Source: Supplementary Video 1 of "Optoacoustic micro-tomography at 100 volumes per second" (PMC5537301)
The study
The authors build a 3D optoacoustic imaging system. Short, unfocused laser pulses make light-absorbing material emit ultrasound, which a 510-element hemispherical array records to reconstruct a volume. They test it on microspheres, zebrafish larvae and a mouse.

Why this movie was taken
It is the test on live, unrestrained animals. The methods say two freely swimming zebrafish larvae were imaged (age and strain not stated for this experiment) in a water-filled cavity 4 mm across inside agar; the figure text speaks of one fish. No label is used: brightness (black to red to yellow) reports absorption of 720 nm light; the paper names melanin in melanophores as a strong absorber. The array was stationary, with one volume per laser pulse (100 per second, 10 ms apart), no averaging. Each reconstructed volume was 64 mm³ (180 × 180 × 180 voxels). The three boxed panels are probably maximum intensity projections along three perpendicular directions; axes are not labelled. No clock or scale bar is visible in the frames supplied. Many file frames are repeats, so file frame spacing may not be 10 ms; the last is black.

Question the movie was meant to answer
How do the position, orientation and shape of the absorbing signal from a swimming larva change over time in three dimensions?

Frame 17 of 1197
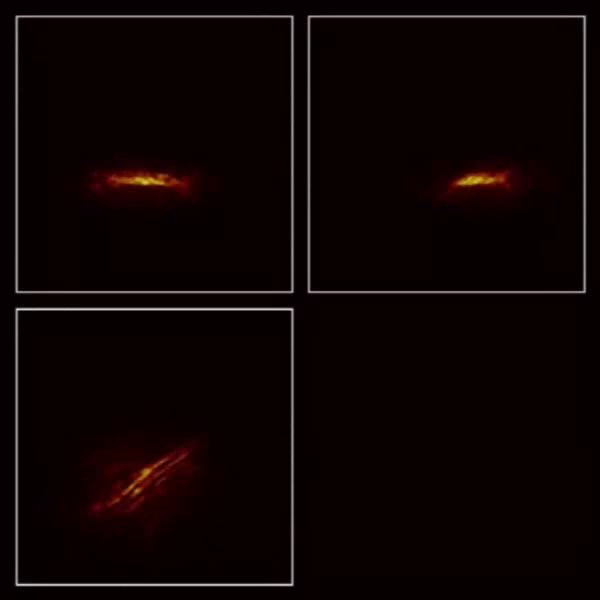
The system is a live, unrestrained zebrafish larva in a small water-filled chamber, seen through its own pigment. Melanophores, which are neural crest-derived cells packed with melanin, absorb the 720 nm pulses, heat slightly and emit ultrasound. In zebrafish larvae they typically form lengthwise stripes along the back, flanks and belly, and the eye's pigment epithelium is also rich in melanin. Muscle and fin are nearly transparent, so the pigment marks the body only in part.

Larvae generally swim in short bouts: spinal circuits contract the left and right trunk muscles alternately, bending the tail tens of times per second, with glides and rests between. Volumes 10 ms apart should follow turns and body displacement, but give only a few samples per tail beat. The experiment asks how the absorbing pattern moves, turns and bends in 3D.

Here the pigmented body bows gently one way, then the other, and is nearly straight again, while staying in place. Weak alternating trunk contraction would do this, so the larva is probably active rather than resting. One projection shows it as a slanting band of roughly parallel streaks; the other two show it thin and close to level. If each panel spans 4 mm, the strong signal is about 1.3 mm long, with fainter haze beyond, probably only part of the animal. The streaks may be pigment stripes, though reconstruction could add to them. Only one elongated source is evident, and head and tail cannot be told apart.

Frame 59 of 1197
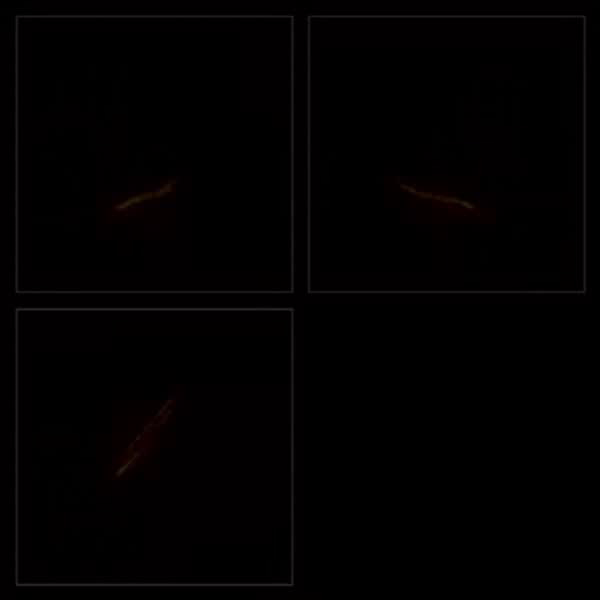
The larva flexes from side to side in place, then makes a very strong bend and leaves. At first the pigmented trunk bows one way and then the other from one volume to the next while its centre stays put, as alternating left-right muscle contraction would produce. The swing grows slightly until the body snaps into a deep U and then an almost closed ring roughly 0.8 mm across, if each panel spans 4 mm. Trunk muscle on one side probably shortened strongly, as in a sharp turn or a startle, though no stimulus is shown.

The U shows in one projection while another shows a short, nearly straight band. Because larvae bend mainly side to side, the body's left-right axis probably lay near the plane of the U. The bent body then opens while the signal moves about 1 mm to one side, so the bend probably drove a real departure.

The panel borders dim along with the signal until the screen is black, so melanin absorption was not lost. The tilted, almost straight line that follows opens a new sequence; it is not the end of this turn.

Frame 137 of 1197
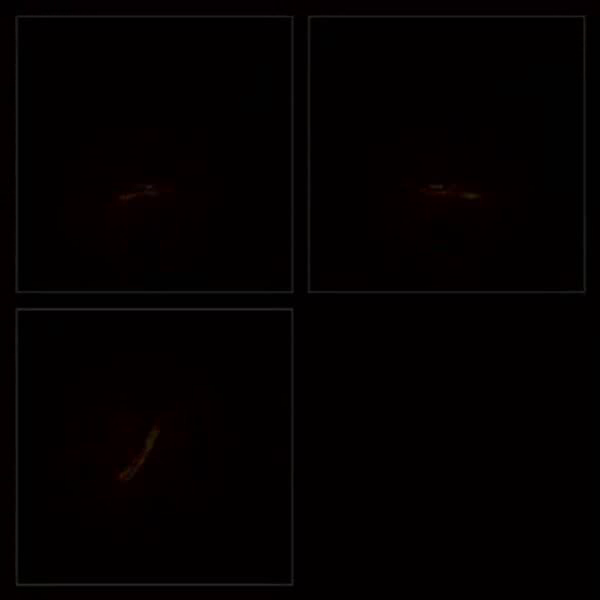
The larva beats its trunk from side to side without travelling. The pigmented body keeps its place and slanted heading, its centre wandering only about 0.1 mm if each panel spans 4 mm. One end swings about twice as far as the other, so the steadier end is perhaps the head. The curvature reverses rhythmically: one cycle takes about three displayed volumes and repeats for ten cycles or so. If those volumes are consecutive, 10 ms apart, this is about 33 Hz, slightly faster than the 24–30 Hz reported for slow swimming in zebrafish larvae (PMC8921517), although three samples per cycle could alias a faster beat.

Alternating left-right trunk contraction explains the rhythm. The lack of progress suggests that the small beats yield little net thrust, that the fins balance it, or that the agar wall blocks it.

Two projections share the bends while the third stays straighter and shows two parallel streaks. Because larvae flex sideways, the animal may be lying on its side, and the streaks could be its dorsal and ventral melanophore stripes. At times a slight curve appears in that third view too, as a small roll would produce. The pose stays continuous as the view starts to fade, so the beating probably continues to the end of this sequence.

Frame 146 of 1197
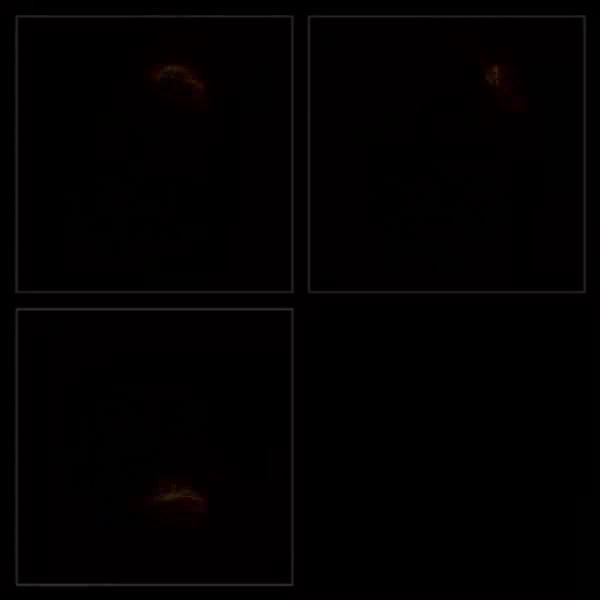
The larva now appears in a different place and posture, but nothing here shows it swimming there. The nearly straight body fades to black along with the panel borders, and a compact, arched pigmented source then fades in far from the old position. This supports the cut suspected earlier, so the jump gives no swimming speed. The animal could be the same larva in a later sequence or the second one mentioned in the methods.

The melanin signal forms an arch in one projection and is foreshortened in another, as expected if the trunk is curved mainly in one plane. Contraction of trunk muscle on one side would produce this, perhaps during a turn or against the agar wall. However, the visible source is short and diffuse, so it could instead be only part of the body, or be distorted by poorer reconstruction away from the volume's centre. The arch holds its shape as it brightens, so no active bending is seen yet.

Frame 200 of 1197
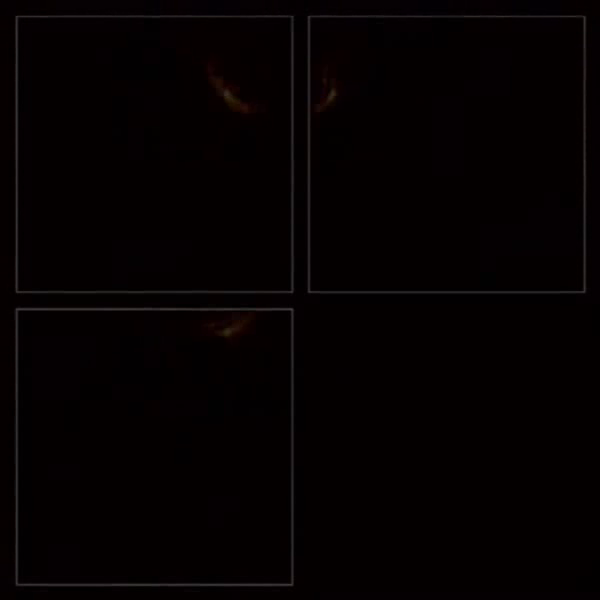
The larva makes a fast, tightly turning run across the chamber. Borders stay at full strength through most of it and the three projections agree, so the movement is real and not a series of cuts. The absorbing source crosses about 2.3 mm along one axis, if each panel spans 4 mm. Its centre jumps by about half a millimetre per displayed volume, which would be some 50 mm/s if volumes are consecutive, although part of each jump comes from different pigment dominating.

The arch first closes into a ring, then the paired points swing round with the trunk curving behind. The body next makes an L and a U, reversing course in mid-chamber. Such strong bends would come from one-sided trunk contraction, as in sharp turns or an escape.

For several volumes the pattern gives way to one or two intense points with a faint trail or halo. The source is compact in all three projections, so viewing a straight body end-on cannot explain it. A dense melanophore cluster or part of the eye may dominate while weaker pigment stays below the display range.

A curved trunk then reappears, bends one way and the other, and ends against the volume's border, where an arch and an opposite U follow each other. Turning along the agar wall would fit, though part of the animal may lie outside the volume. The final dimming includes the borders, so it is not pigment loss.

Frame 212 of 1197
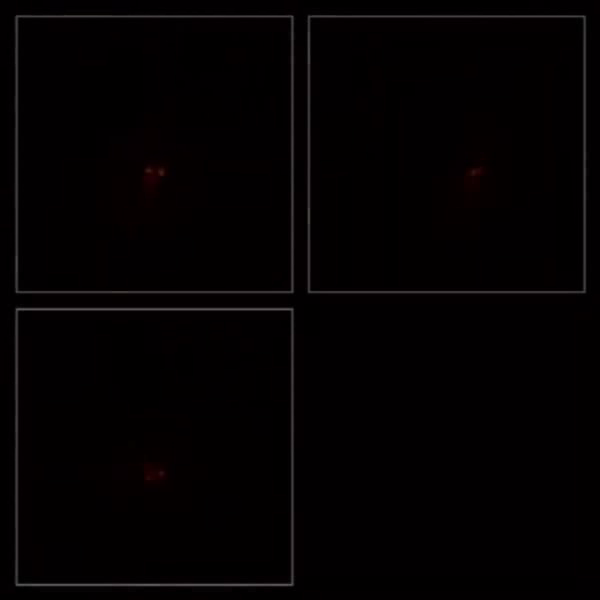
The larva probably moves head-first through mid-chamber, although a full fade to black separates this sequence from the curled body, so the jump inward is no evidence of swimming. Two strongly absorbing points lie side by side, with a fainter tail of signal trailing at roughly right angles to the line joining them. The tail appears in two projections and collapses in the third, as expected if that view looks along the body. This arrangement strengthens the idea that the pair marks pigmented eyes with the trunk behind. However, their spacing, about 0.2 mm if each panel spans 4 mm, seems narrow for eye centres, so paired melanophore clusters remain possible.

As the view brightens, the pair shifts by roughly 0.6 mm and then 0.3 mm, mainly away from the trailing side; the first pose is so faint that its place is less certain. Projections that share an axis agree, supporting real travel. The shrinking steps would suit a glide after a stroke, and no bending is visible.

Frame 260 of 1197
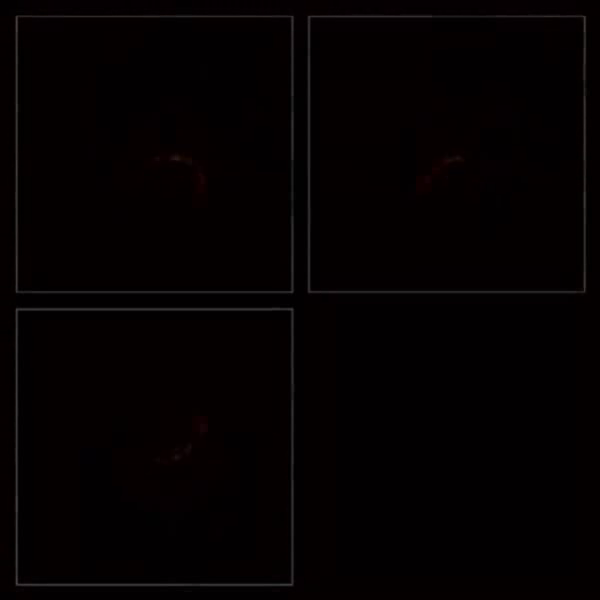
The larva coasts head-first after a propulsive stroke and then turns sharply. The paired absorbing points lead and the pigmented trunk trails, travelling roughly 1.3 mm in three dimensions if each panel spans 4 mm. The advance shrinks from about 0.15 mm per displayed volume to almost nothing without a visible trunk bend, as expected if water drag slows a glide. If volumes are consecutive, that is a drop from about 15 mm/s to near rest.

Two pigmented streaks run back from the pair and converge on a third intense spot before a faint, tapering tail. This strengthens the head-first reading and fits melanophore rows narrowing from head to trunk. Matching the projections gives the pair a steady three-dimensional spacing of about 0.2 mm. Eyes remain plausible but unproven. The streaks brighten at full border strength, perhaps through a roll or a better-detected position; new melanin could not form so fast.

As the view begins to fade, the body abruptly becomes a single point in a halo, then a short line, then an arch lower in the chamber. No black frame intervenes, so the larva probably ended its glide with a strong bend and a fast change of course.

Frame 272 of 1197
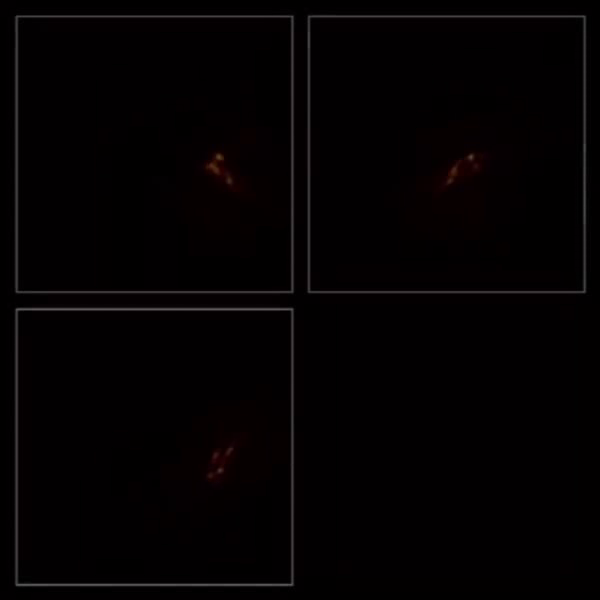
The larva's pigment now reads as a compact, roughly straight front part of the body, but a full fade to black separates it from the curved body. Its straightening and change of place were therefore not seen and give no evidence of a muscle contraction or swim stroke. While the new view brightens along with its borders, the pigmented points keep their places, so no swimming or bending is visible yet.

Matching the three projections gives about four strongly absorbing points in two rows, with a faint tail running from one end obliquely through the chamber. The pair opposite the tail is about 0.2 mm apart if each panel spans 4 mm, close to the earlier spacing, so this is probably the same anatomy in a new orientation. A second pair lying behind the first favours paired melanophore clusters along the head or front trunk, and weakens the case that the pairs alone identify the eyes. The rear trunk is probably too weakly pigmented to show clearly here.

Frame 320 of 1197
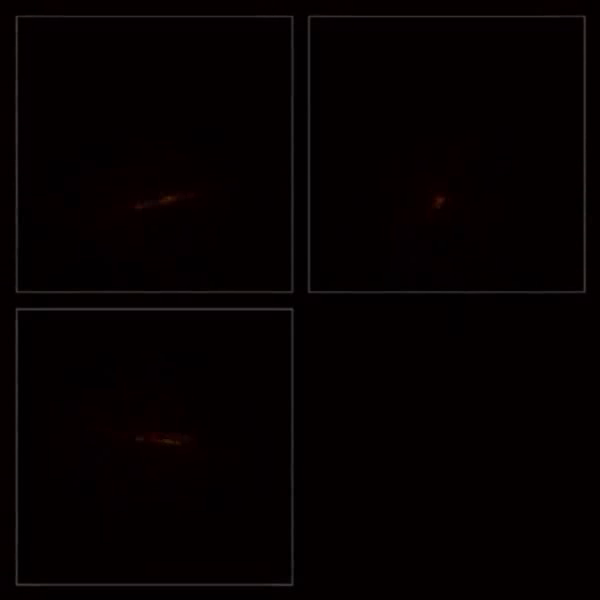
The larva probably turns sharply, then flexes its trunk from side to side and straightens. At first the pair of strongly absorbing points trades ends with the tail in all three projections. That fits a tight turn, unless a similar pair now marks the other end.

The body then lies along a new axis, about 1.3 mm of it visible if each panel spans 4 mm. One projection shows a bow in one direction, then the opposite curvature near one end, a shallow S, and finally a nearly straight line. Alternating left-right trunk contraction would explain this, then relaxation. The body shifts only a few tenths of a millimetre with no steady advance, so these bends may steer or brake rather than propel it.

Seen edge-on to the bending, the trunk stays nearly straight and resolves into two melanophore rows about 0.2 mm apart. Because larvae flex sideways, these are probably dorsal and ventral stripes, as suggested earlier. The final dimming is another video fade.

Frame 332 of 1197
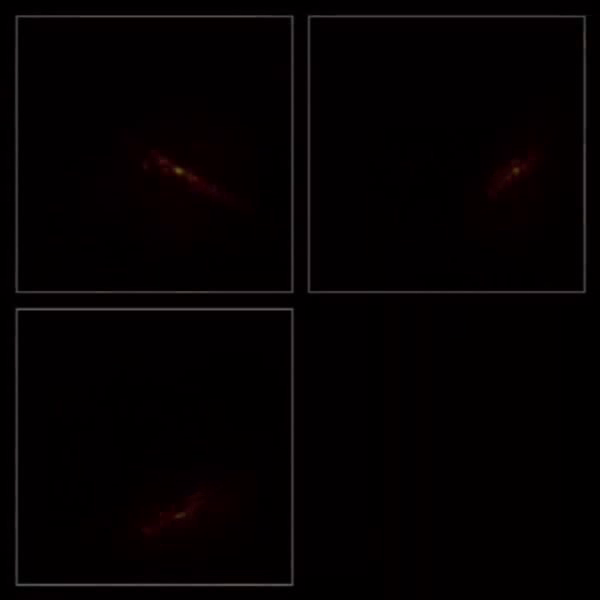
The larva now holds a nearly straight body at an oblique angle through the chamber, as expected in a rest or glide, when left and right trunk muscles are about equally relaxed. The screen went fully black in between, so its new position and heading were not seen to arise from a swim.

The three projections agree on one tilted line, about 1.2 mm long where melanin absorbs strongly. A fainter taper extends it in one view, if each panel spans 4 mm. One end splits into two points nearly 0.2 mm apart, close to the earlier pairs, while the other thins out. The forked end is therefore probably nearer the head, and the strongest spot just behind it probably a dense melanophore cluster on the head or front trunk.

That spot stays put as the view brightens, so no travel is seen. The forked end looks slightly bowed at first, then straighter. This could be a small flexion relaxing, or weak pigment becoming visible.

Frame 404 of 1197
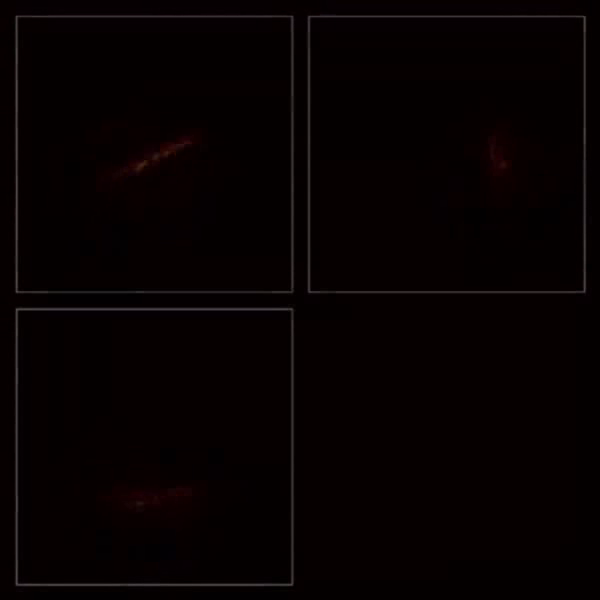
The larva turns on the spot and then beats its trunk from side to side without travelling. The pigmented body passes through an arched pose as it swings roughly 50° in one projection and levels out in another, while its centre shifts only about 0.4 mm if each panel spans 4 mm. No fade to black occurs, so this is a real reorientation, and the arch suggests that one-sided trunk contraction drove it.

The visible trunk then droops, bows the opposite way and straightens again and again, with its centre steady to about 0.1 mm. One cycle takes a little over three displayed volumes, or about 30 Hz if these are consecutive, close to the earlier rhythm. Alternating left-right trunk contraction explains it, with some whole-body rocking added. The bends are clearest where the body is thin. The adjoining view mostly shows two parallel rows, supporting dorsal and ventral melanophore stripes. The near-end-on view briefly shows a hollow oval, as expected if pigment lines the body surface around unpigmented muscle.

Late in the flexing, the signal strengthens and the thin line widens into several strands, probably because a roll separates overlapping rows. The flexing goes on as the view starts to dim, so the last tilted pose is probably another phase of the same beating.

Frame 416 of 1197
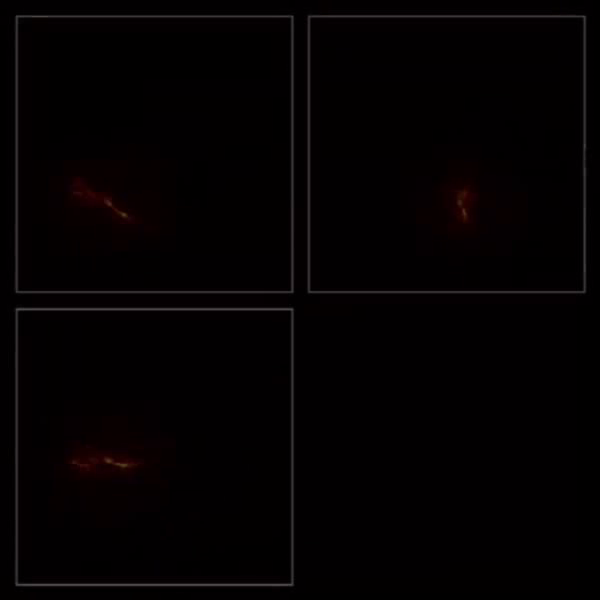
The larva probably bends, turns and moves a short way at the start of a new sequence. The earlier straight body faded to black along with the borders, so the jump to this region is no evidence of swimming. As the new view brightens, the pigmented body goes from nearly level, through an arch, to a line tilted by about 35° in one projection, and its centre shifts roughly half a millimetre if each panel spans 4 mm. The other projections agree on a small depth shift, favouring real movement. One-sided trunk contraction would form the arch and could drive the turn, though the first pose is very faint.

About 1 mm of pigmented body is now visible: a broad, weak end that looks forked in one projection, and a thin row with two strongly absorbing points. If the fork is the head-side pair seen before, the larva moved roughly head-first, as a steering stroke and glide would produce. The slight kink seen in another projection could be trunk flexion or unevenly spaced melanophore clusters.

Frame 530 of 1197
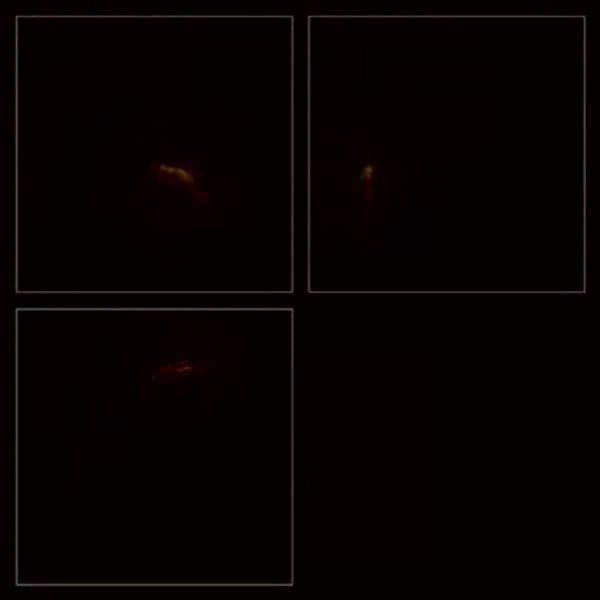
The larva holds station and drifts, then dashes across the chamber, flexes there and dashes back out. After a quick swing that puts the paired points at the upper end, the body keeps a tilted heading and shifts about 0.4 mm in depth, nearly at right angles to its length, if each panel spans 4 mm. Forward swimming does not explain this; drift or recoil from tail bending might. Strands separating at the broad end suggest a roll.

The paired points then lead the trunk about 2 mm in three displayed steps, with borders at full strength throughout, so this is a real head-first dash. At 10 ms per step it would be roughly 70 mm/s. A strong propulsive stroke must have driven it, though only one compact pose marks its start.

Near the volume's edge the trunk bows gently both ways and nearly straightens, again supporting left-right muscle contraction. The visible body shifts about half a millimetre along its axis and largely returns; shifting pigment visibility could contribute.

An intense point next leads another run of about 2 mm in a new direction, beginning before the fade. The trunk trails it, straightens and then bows into a short arch as the view dims, probably braking or turning at the end of the same swim.

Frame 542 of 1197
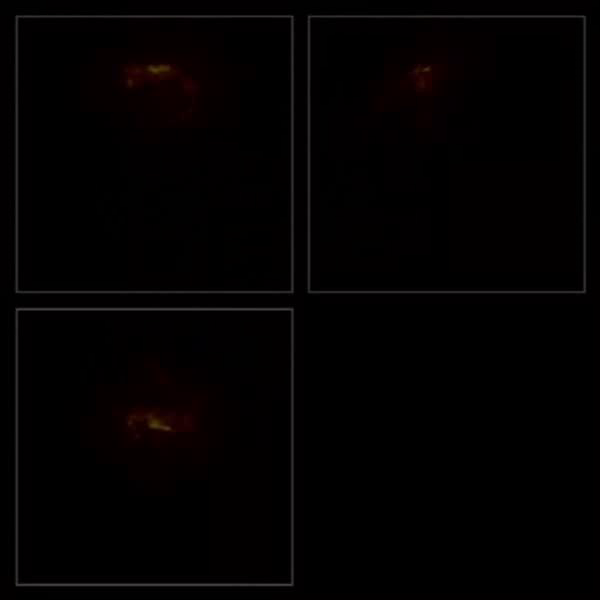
The larva bends its trunk from a nearly straight pose into a strong hook. In the closing moments of the earlier sequence its short arch swings to a steeper, compact line, perhaps a last turn, although weaker pigment may simply have dropped from view. A fade to black follows, so the move across the chamber was not seen.

As the new view brightens, the pigmented body first lies as a short, steeply tilted line. It then curves into a hook about 1 mm across in one projection, if each panel spans 4 mm. In the other two the hook collapses into a short, nearly level band and a compact cluster, as expected if the bend lies mainly in one plane. Rapid contraction of trunk muscle on one side would form this shape, as in a turn, and the change from line to hook takes only about one displayed volume. The split, spotted end may be the head side and the faint far arc the tail, though weak pigment and reconstruction haze make that tentative.

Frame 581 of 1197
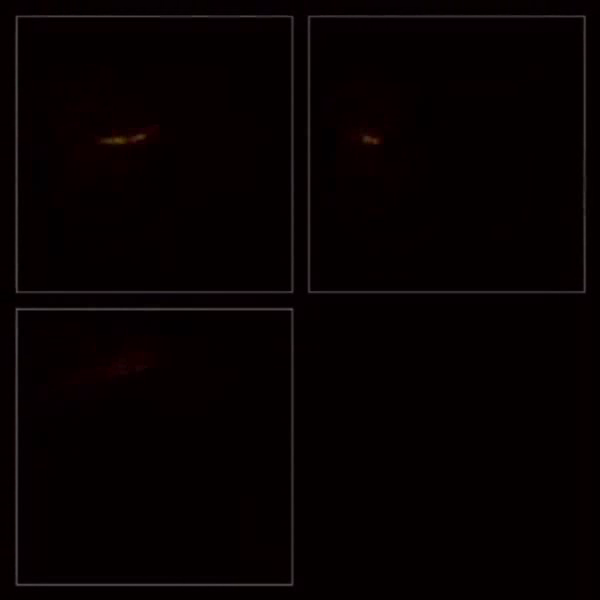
The larva swims around the chamber wall, turns inward and then turns repeatedly in place. Full-strength borders and agreeing projections make this a real excursion. From the hook its body curls again, and the pigment then becomes a few points. It next forms a large arch with the broad end leading and the taper trailing, and reaches the volume's edge about 2.6 mm beyond those points if each panel spans 4 mm. Its centre moves about half a millimetre per displayed volume, some 50 mm/s if these are consecutive. One-sided trunk contraction could steer it along the agar. At the edge only one or two intense spots and a halo remain, probably because much of the body is poorly detected.

The larva next appears well inside, the paired points leading and the trunk in an S. Opposite curvatures along one body are what a bending wave from alternating left-right contraction would produce, a stronger sign of propulsion than earlier bends. In slow-swimming larvae the S also helps keep the head steady (PMC8921517).

The body then swings by almost a right angle between successive volumes, arches and ends nearly level and gently bowed. These are large, quick turns rather than a smooth glide, and only the last pose looks settled. The last dimming includes the borders.

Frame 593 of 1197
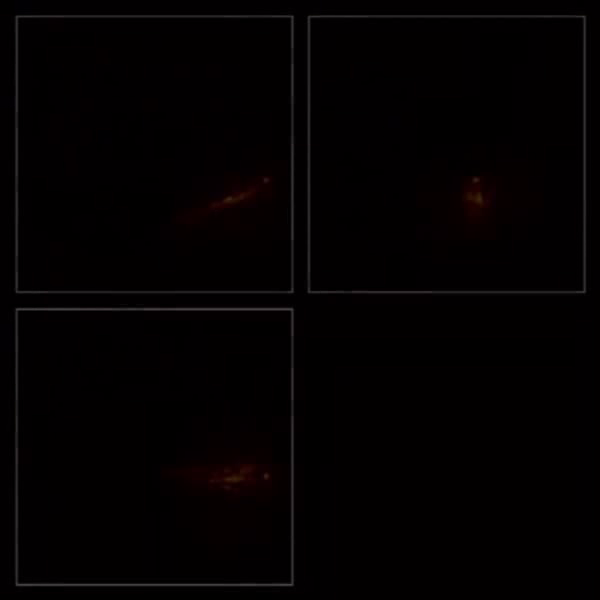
Before the video goes black, the larva probably flexes or rocks once more. The end of its pigmented body that curved one way now droops the other way, while the whole body shifts only about 0.2 mm if each panel spans 4 mm. Alternating left-right trunk contraction would explain the reversal, though a roll of the body is possible and the signal is already very weak.

The larva next lies obliquely near the far side of the volume, but the black gap means this move was not seen as swimming. Its pigment looks thin in one projection and spreads into several lengthwise rows, about 0.25 mm across, in another; the third looks nearly along the body. This fits melanophore stripes on a fairly straight trunk. A single absorbing point, matched in all three views, sits beyond the rows toward the volume's edge. It could be a head cluster, or the intense spot seen earlier where the rows converge before the tail, so heading is uncertain. The point stays put as the view brightens, so no travel is seen.

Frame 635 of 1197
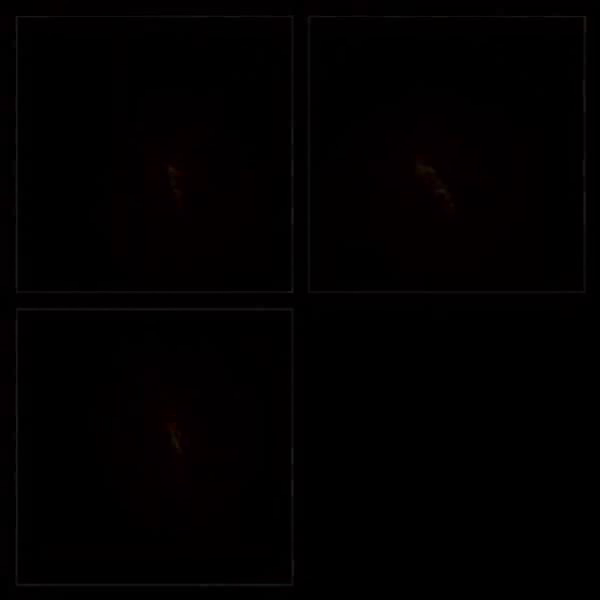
The larva reverses away from the volume's edge, glides to a near stop and then bends sharply and leaves. The isolated point resolves into a pair about 0.2 mm apart at the same end of the body, if each panel spans 4 mm, so it was probably the head-side landmark. In one step the pair then lies almost 1 mm inward with the tail trailing back toward the edge, which requires a sharp turn. It next advances about 0.8 mm, then 0.4, 0.3 and 0.2 mm per displayed volume. The trunk looks nearly straight as progress shrinks, so drag on a glide is likely. If volumes are consecutive, speed fell from about 80 mm/s to under 10 mm/s within a few hundredths of a second. The trunk's pigment rows strengthen while the pair becomes less dominant, probably through better detection or a roll.

In the place where it slowed, the body then forms a tight C in two projections and a compact cluster in the third. Strong one-sided trunk contraction would explain this, as in a sharp turn or startle. Over the next few volumes the body stays strongly curled, with intense points alternating with the curl. It ends nearly straight roughly 1 mm away. The view dims smoothly with no black frame between, so this is probably one manoeuvre: the bend released with propulsion.

